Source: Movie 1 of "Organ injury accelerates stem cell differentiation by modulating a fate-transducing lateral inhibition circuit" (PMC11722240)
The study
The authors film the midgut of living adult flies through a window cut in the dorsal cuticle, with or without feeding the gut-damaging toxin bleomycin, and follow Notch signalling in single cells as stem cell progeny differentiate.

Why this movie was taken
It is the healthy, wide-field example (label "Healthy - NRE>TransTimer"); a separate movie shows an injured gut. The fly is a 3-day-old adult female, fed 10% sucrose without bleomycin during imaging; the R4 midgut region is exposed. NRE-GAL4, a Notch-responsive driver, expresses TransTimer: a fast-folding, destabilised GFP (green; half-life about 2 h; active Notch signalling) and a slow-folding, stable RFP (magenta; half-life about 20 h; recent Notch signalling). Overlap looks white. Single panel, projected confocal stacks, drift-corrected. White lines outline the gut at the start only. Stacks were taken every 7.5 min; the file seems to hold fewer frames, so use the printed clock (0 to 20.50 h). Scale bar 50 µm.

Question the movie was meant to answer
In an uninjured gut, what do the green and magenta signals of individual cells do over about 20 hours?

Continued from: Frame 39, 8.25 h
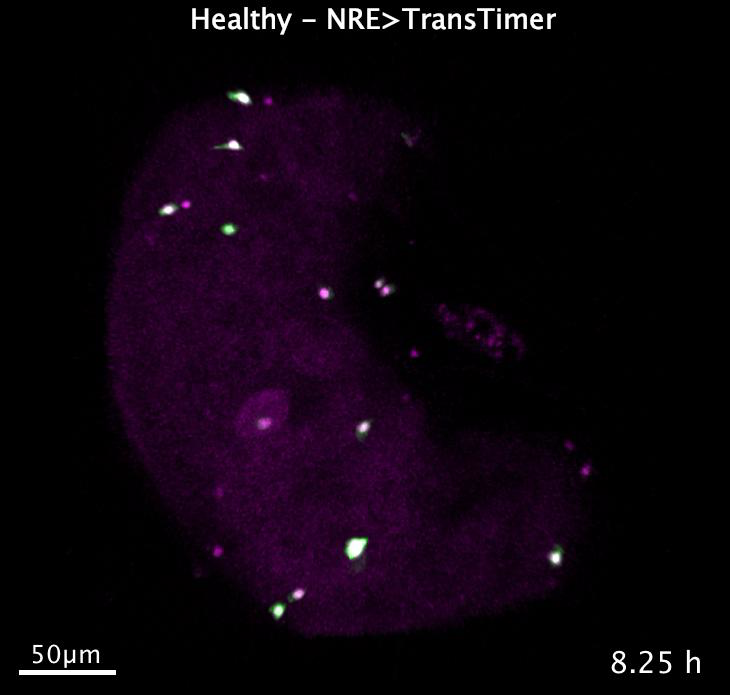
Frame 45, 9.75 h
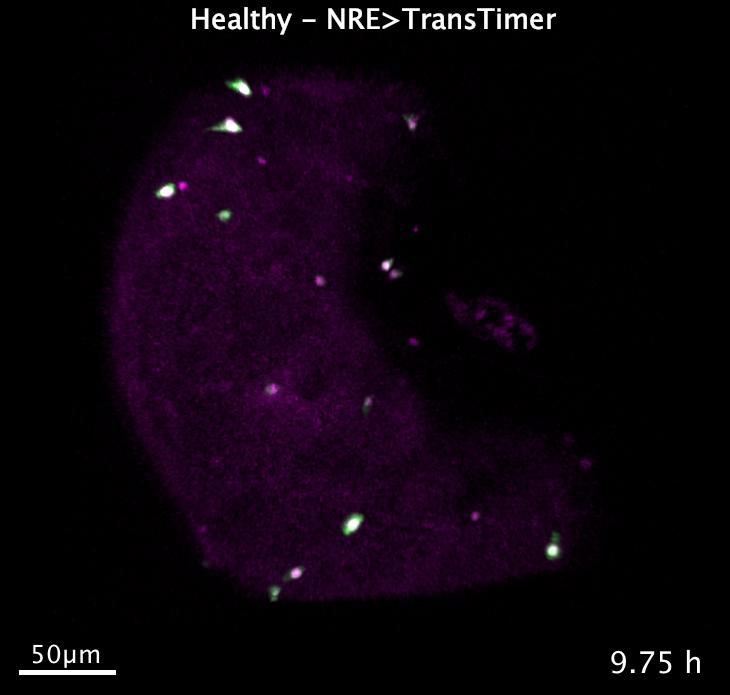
Most Notch histories move little over these 90 minutes, and one cell directly supports the earlier depth explanation. As the loop's far end draws inward around 9.00 h, probably by visceral muscle contraction, its double-positive cell disappears. It returns with both proteins when the wall moves back by 9.50 h, so it left the imaged volume rather than switching Notch off. The views at 9.00 and 9.25 h are effectively identical and not independent.

The flank pair begins to diverge. Its RFP-rich member loses more GFP than RFP, so RFP now exceeds GFP and Notch is probably weakening there, while its GFP-rich neighbour loses both together, as depth would do. In the touching pair, the double-positive cell stays brighter and somewhat fuller while its partner loses most of its remaining trace of GFP, so the two move further apart. The fuller look could be sustained reporter output or early enlargement, but the tapered cell brightens too, so local depth may contribute. The isolated cell keeps a pale core, with RFP steady at about 0.4 of GFP.

The RFP oval is gone by 8.50 h and returns as a faint halo at 8.75 h beside the same mid-gut cell. Focus brings it in and out, so it is not new Notch history.

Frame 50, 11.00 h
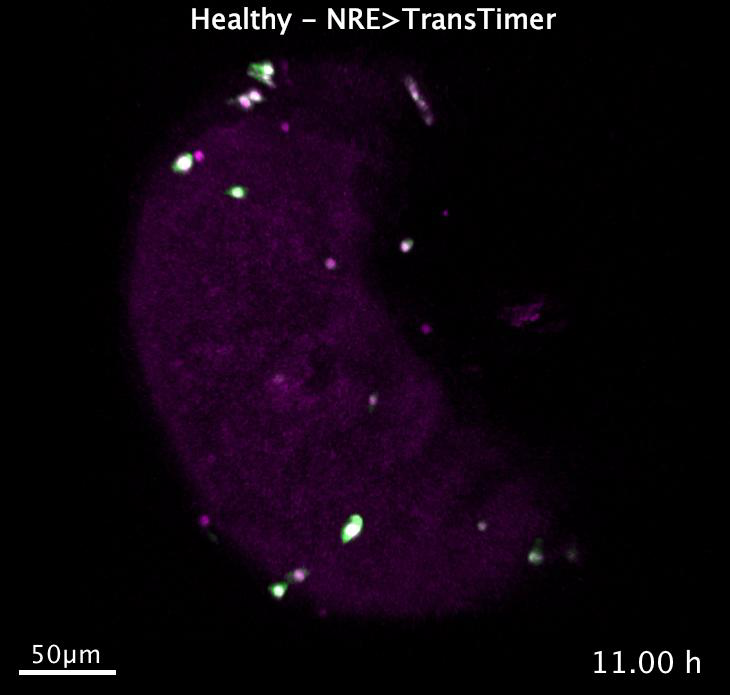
Notch histories shift slowly over these 75 minutes. The isolated cell brightens around a paler core, nearly white by 11.00 h, with RFP approaching half of its GFP. Slow-maturing RFP accumulating under continuing Notch activity explains this: better focus brightens both proteins but would not raise one relative to the other. The GFP-rich member of the flank pair regains the pale core it has had for hours, its RFP-to-GFP balance now steady, so it has probably settled into continuing signalling. Its RFP-rich partner stays beside it with waning GFP, so these neighbours remain out of step. The mid-gut cell loses GFP faster than RFP and fades to a faint RFP trace, compatible with waning Notch although depth contributes.

The touching double-positive cell swells, shrinks and swells again, weakening my earlier suggestion of early enlargement; its partner remains RFP-only.

Between 10.75 and 11.00 h the loop's far end draws inward abruptly, probably by visceral muscle contraction. The tapered cell splits into two lobes, another stretches into a rod, and the inner-curve pair appears as one body. Such simultaneous changes suggest motion during the stack and tilt, not division or fusion.

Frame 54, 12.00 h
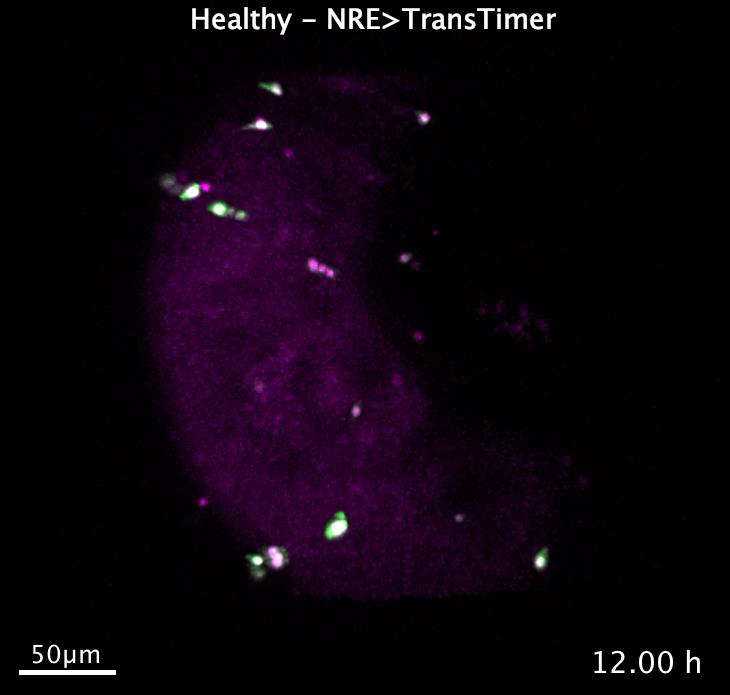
Notch histories hold through this hour, and the apparent new cells at 12.00 h are almost certainly the same cells recorded repeatedly as the gut moved. Between 11.75 and 12.00 h, the isolated GFP-rich cell and an RFP-rich cell deeper in the gut each become a row of three bodies along a similar diagonal, while the touching double-positive cell gains a pale companion. Unrelated cells would hardly divide together along one axis within 15 minutes. The upper wall also shifts inward by about 10-15 µm, probably by visceral muscle contraction. The flank pair's extra lobes may have the same cause. Peristalsis continues under this kind of imaging, and duplicated cells from movement within a stack are a known result [PMC6277200].

The earlier distortions reverse, as motion predicts: the tapered cell is single again by 11.25 h with its process, the rod becomes compact by 11.50 h, and the inner-curve pair separates again. The far-end double-positive cell brightens abruptly at 11.50 h, probably by returning to the imaged volume. The isolated cell keeps its pale core throughout, supporting some RFP, while the touching pair's partner remains RFP-only. The deeper cell, double-positive at the start, keeps only weak GFP, so its Notch activity has probably waned over the preceding hours.

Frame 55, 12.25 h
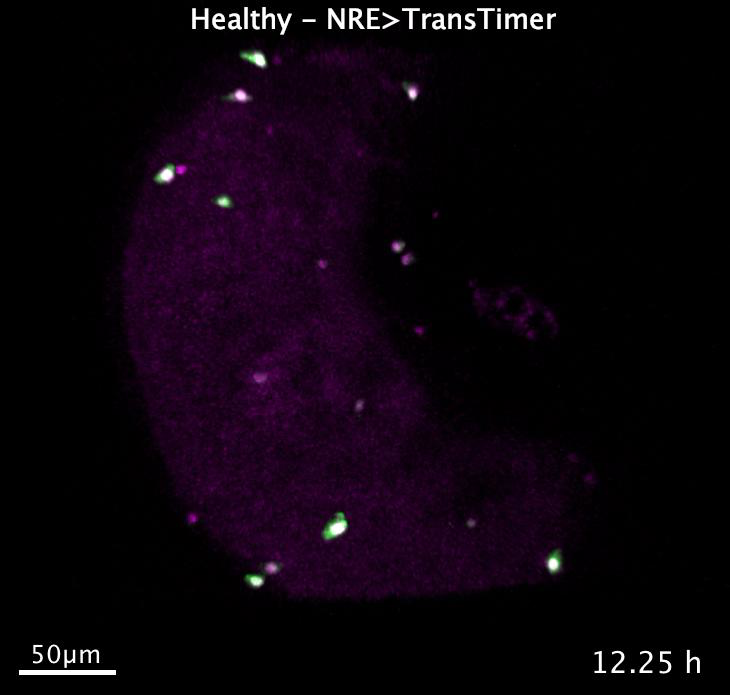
The extra bodies were not new cells: within 15 minutes each row returns to one cell, as expected if moving cells were recorded repeatedly during the stack. The isolated GFP-rich cell and the deeper RFP-rich cell are single again. The touching double-positive cell has lost its pale companion and now sits close to where that companion appeared. The flank pair is again one GFP-rich and one RFP-rich cell, so its extra lobes had the same cause.

The upper wall swings back outward, carrying its cells about 15 µm, while the far end moves less. Relaxing visceral muscle or luminal filling could do this. The gap between the touching pair and the isolated cell roughly doubles, probably from wall bending rather than migration.

Notch histories hold: the pair's partner stays RFP-only, and the isolated cell keeps a pale core though dimmer. The inner-curve pair resolves again, both RFP-rich. The mid-gut cell's RFP partly recovers, so depth contributed to its earlier fading.

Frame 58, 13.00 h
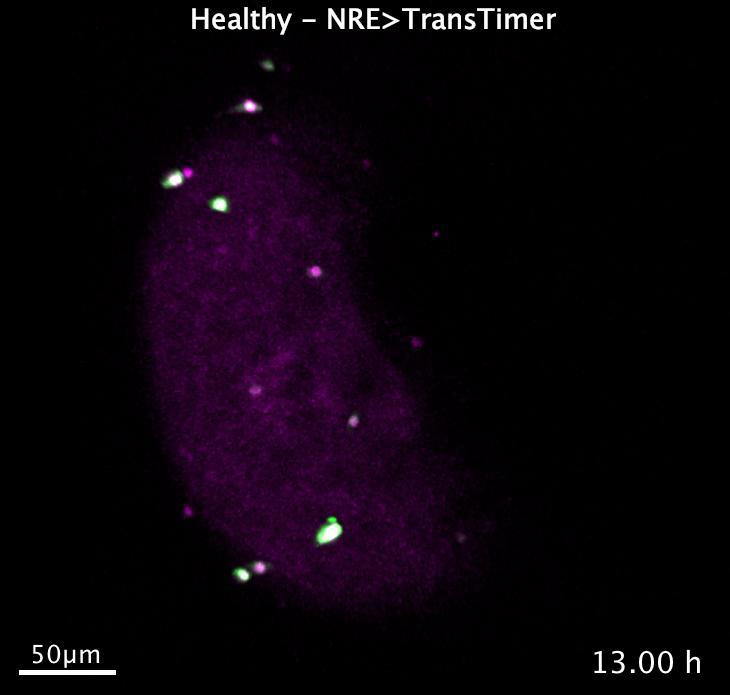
The gut wall shifts through the imaged volume while Notch histories hold. Between 12.75 and 13.00 h the upper inner cell, what remained of the inner-curve pair and the far-end double-positive cell all vanish, and the uppermost cell dims. Losing RFP and GFP together in 15 minutes is far too fast for turnover. The luminal glow narrows too, while the isolated cell and the deeper RFP-rich cell brighten, so the margins probably sank out of the stack as the central wall came into better view. Muscle contraction or a whole-organ shift could do this.

The isolated cell's pale core is now nearly white, further supporting RFP in it, though focus still hides whether RFP is rising. The touching pair keeps its RFP-only partner, and the tapered cell keeps its process. The larger cell's GFP-rich cap now shows as a small, distinct bead nearly free of RFP. A cell extension seen from a new angle is likely; a neighbouring cell remains possible, and no division was seen.

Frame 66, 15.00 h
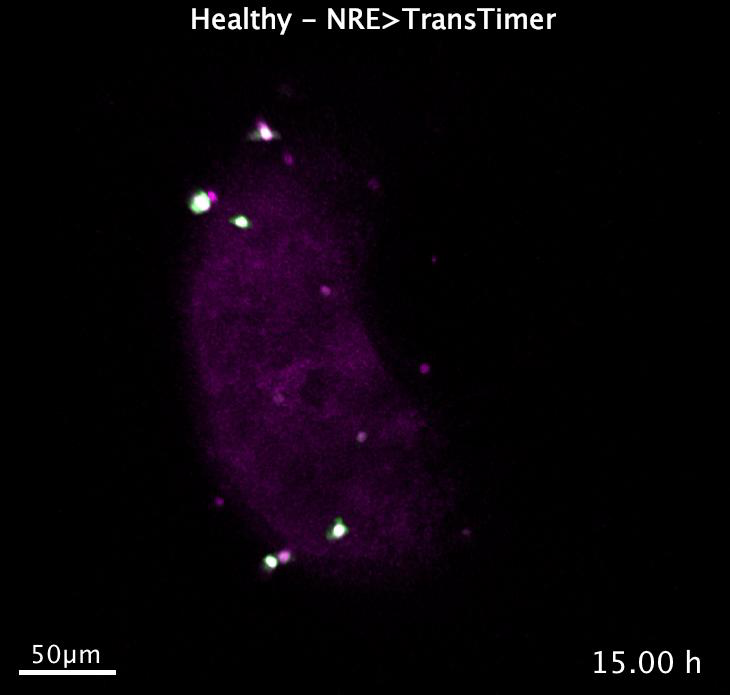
Returning cells confirm that the 13.00 h losses were wall movement, while a few cells drift further toward RFP. The upper inner cell and a body of the inner-curve pair reappear at 14.00 h with both proteins, dim by 14.75 h and are gone at 15.00 h. The uppermost cell likewise brightens, then vanishes in the last 15 minutes, as the outer wall draws inward by roughly 10-15 µm. Neither signal could turn over that fast; muscle contraction or a whole-organ shift probably carried them out of the stack.

The touching double-positive cell turns round and larger in that same step while its partner stays RFP-only. Its earlier swellings reversed, so enlargement would need to persist. The isolated cell flattens but keeps its pale core.

The lower mid-gut double-positive cell now looks more RFP-dominated. Two hours could halve its GFP if Notch had stopped, so waning signalling is plausible, but it also dims overall. The flank pair supplies a cleaner case: the RFP-rich member loses GFP while its RFP and its bright GFP-rich neighbour hold, so focus cannot explain it and Notch there is probably weakening. The larger cell shrinks, probably by depth, while its GFP-rich bead remains attached, favouring an extension over a separating cell.

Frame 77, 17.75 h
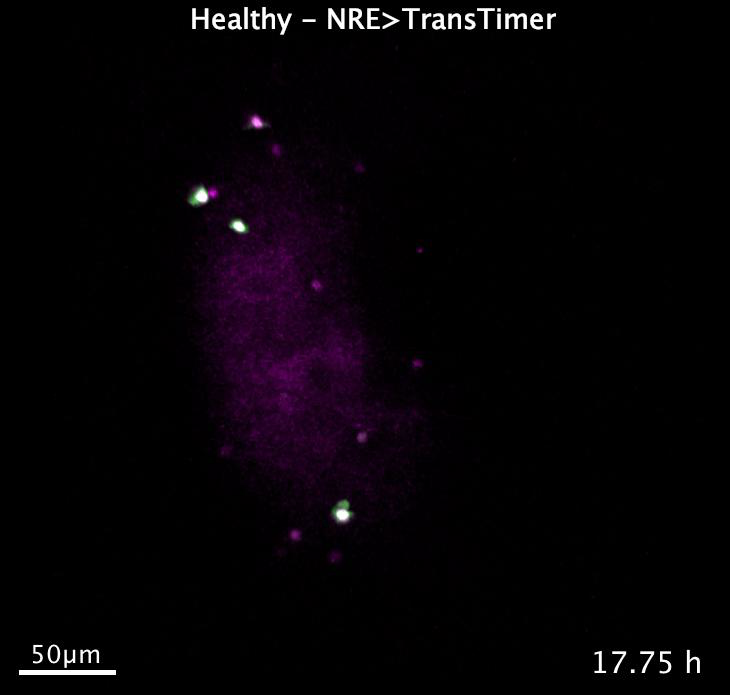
Two cells shift their Notch history here. The tapered cell moves gradually to RFP-dominated, keeping only faint GFP in its process. The RFP-rich member of the flank pair changes more: over 2.75 h its GFP falls to a small fraction, and even allowing for its dimming RFP, its GFP-to-RFP ratio drops to about a third. If Notch had stopped, a 2 h half-life would leave about 39% of the GFP while RFP barely fell. So signalling has probably nearly ceased in this flank cell and is waning in the tapered one, especially since the isolated and touching GFP-rich cells stay bright, though local depth could contribute.

The flank pair's GFP-rich member is lost differently. It dims sharply between 16.00 and 16.25 h, losing RFP as well, and is almost gone by 17.25 h. The drop is too fast for GFP turnover and coincides with the uppermost cell's brief return and loss and with retreating luminal glow, so tilt out of the stack is likelier than signalling; cell loss cannot be excluded. A faint RFP-only cell nearby probably enters the same way.

The touching cell shrinks by 15.50 h, so its enlargement did not persist. The larger cell's GFP-rich bead turns but stays attached.

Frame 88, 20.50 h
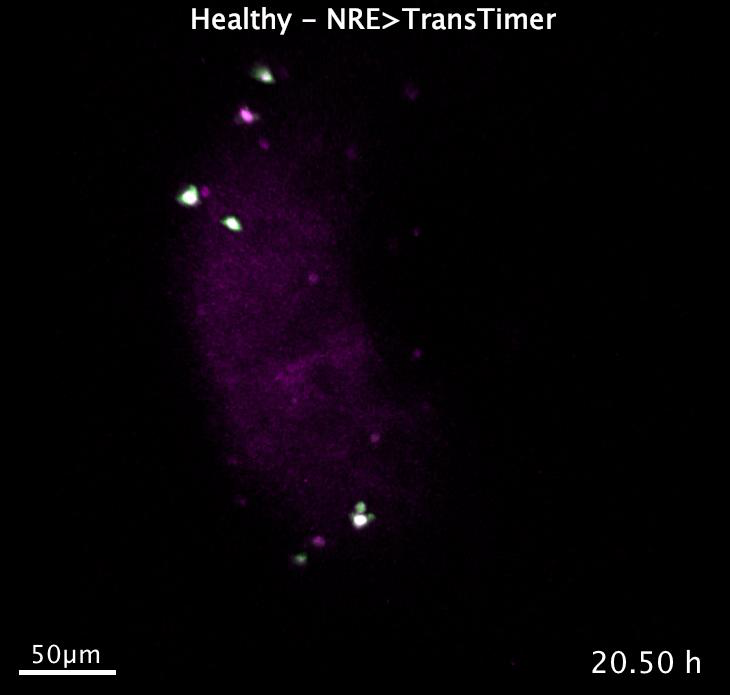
The flank pair's GFP-rich member is back, so its loss reported at 17.75 h was wall tilt, not Notch shutting off or cell loss. It reappears faintly beside its RFP-rich partner at 19.50 h and brightens in both proteins by 20.50 h, as the uppermost double-positive cell also returns. Joint recovery at both ends of the gut fits tissue re-entering the stack. The partner, back in the same view, still has almost no GFP, so its own loss was waning Notch.

The tapered cell stays RFP-dominated, with faint GFP in its process, and the lower mid-gut cell loses most of its remaining GFP tint. Both fit waning Notch, although the second is dim enough for depth to matter. The touching and isolated cells stay bright in both proteins, suggesting continued signalling; the touching partner is RFP-only and dimmer. The larger cell's GFP-rich bead is still attached.

Across 20 h, individual cells take different courses in an uninjured gut. The touching and larger cells sustain both proteins. The isolated cell rises from faint GFP with almost no RFP to bright in both, so its Notch response was switched up during the movie or just before it. The deeper, mid-gut, tapered and RFP-rich flank cells shift toward RFP at different times. No division was seen.

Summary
Intestinal stem cells renew the midgut, and in established models Delta from a stem cell activates Notch in its daughter, favouring enteroblast and then enterocyte fate. TransTimer marks ongoing signalling with GFP and recent signalling with stable RFP. At 0 h reporter-positive cells were sparse and out of step. Neighbouring time points differ little, but over 20 h single cells follow three courses. The touching and larger cells hold both proteins in a steady balance. The isolated cell climbs from faint GFP with almost no RFP: GFP more than doubles, weak RFP appears by about 4.5 h, and both level off near 16 h. The deeper, mid-gut, tapered and RFP-rich flank cells lose GFP relative to RFP, starting at different times. Abrupt disappearances, swellings and extra bodies (8.00, 12.00, 13.00 h) reversed, so wall movement, perhaps muscle-driven, explains them. I saw no division or lasting enlargement.

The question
In an uninjured gut, cells turn Notch reporter output up, hold it or turn it down side by side. Up: the isolated cell, whose RFP goes from under a tenth to about 0.6 of its GFP; the GFP-rich flank cell (RFP gained from 3 to 5 h) and the far-end cell (0 to 4 h) also gain RFP while GFP holds. Sustained: the touching and larger cells, 0-20.50 h. Down: the deeper and mid-gut cells from about 3 h, the RFP-rich flank cell from about 9 h, the tapered cell from about 10 h. The lower mid-gut cell probably passes through the whole sequence: GFP-rich at 0 h, both by 7.50 h, RFP-dominated by 20.50 h. Its steady position beside an RFP-only neighbour supports its identity. The touching cell's RFP-only partner starts with faint GFP, loses most of it by about 10 h, and never regains it. These changes take hours; in earlier live imaging, progenitors crossed into the enteroblast state over 2.4-6.9 h [PMC6277200]. Depth changes, dimming and display saturation prevent reliable rates, proportions or fate assignments.

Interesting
1. Three upper-flank double-positive cells each sit near a small RFP-only cell from the start; the touching pair persists for 20 h. These could be sisters, the RFP-only one having had only brief Notch activity that was already waning. Yet in earlier imaging contact between siblings did not track Notch reporter activity [PMC6277200], so touching need not sustain the brighter cell. Persistence is clear for the touching pair, kinship uncertain. Twin-spot lineage tracing with Delta and Prospero staining would test this.

2. Cells whose GFP wanes stay small, without clear growth toward enterocyte size. They might be paused enteroblasts, or cells returning toward stem-like or enteroendocrine identity; progenitors whose Notch reporter falls back below the enteroblast threshold have been reported [PMC6277200]. Confidence is low, because RFP may mark mainly the nucleus and depth changes blur size. A membrane marker, longer tracking and Pdm1, Delta and Prospero staining of the same cells would help.

3. The tapered cell keeps a process for hours, even as its GFP wanes, and the larger cell carries GFP-rich beads still attached at 20.50 h. Thin enteroblast protrusions after stress are transient, gone by 12 h [PMC6936859], so a process this lasting may serve something else, such as sensing neighbours or reaching for Delta. The process is fairly secure; the beads could be neighbouring cells. Sparse membrane labelling in three dimensions, then blocking protrusion through actin regulators while reading TransTimer, would test this.

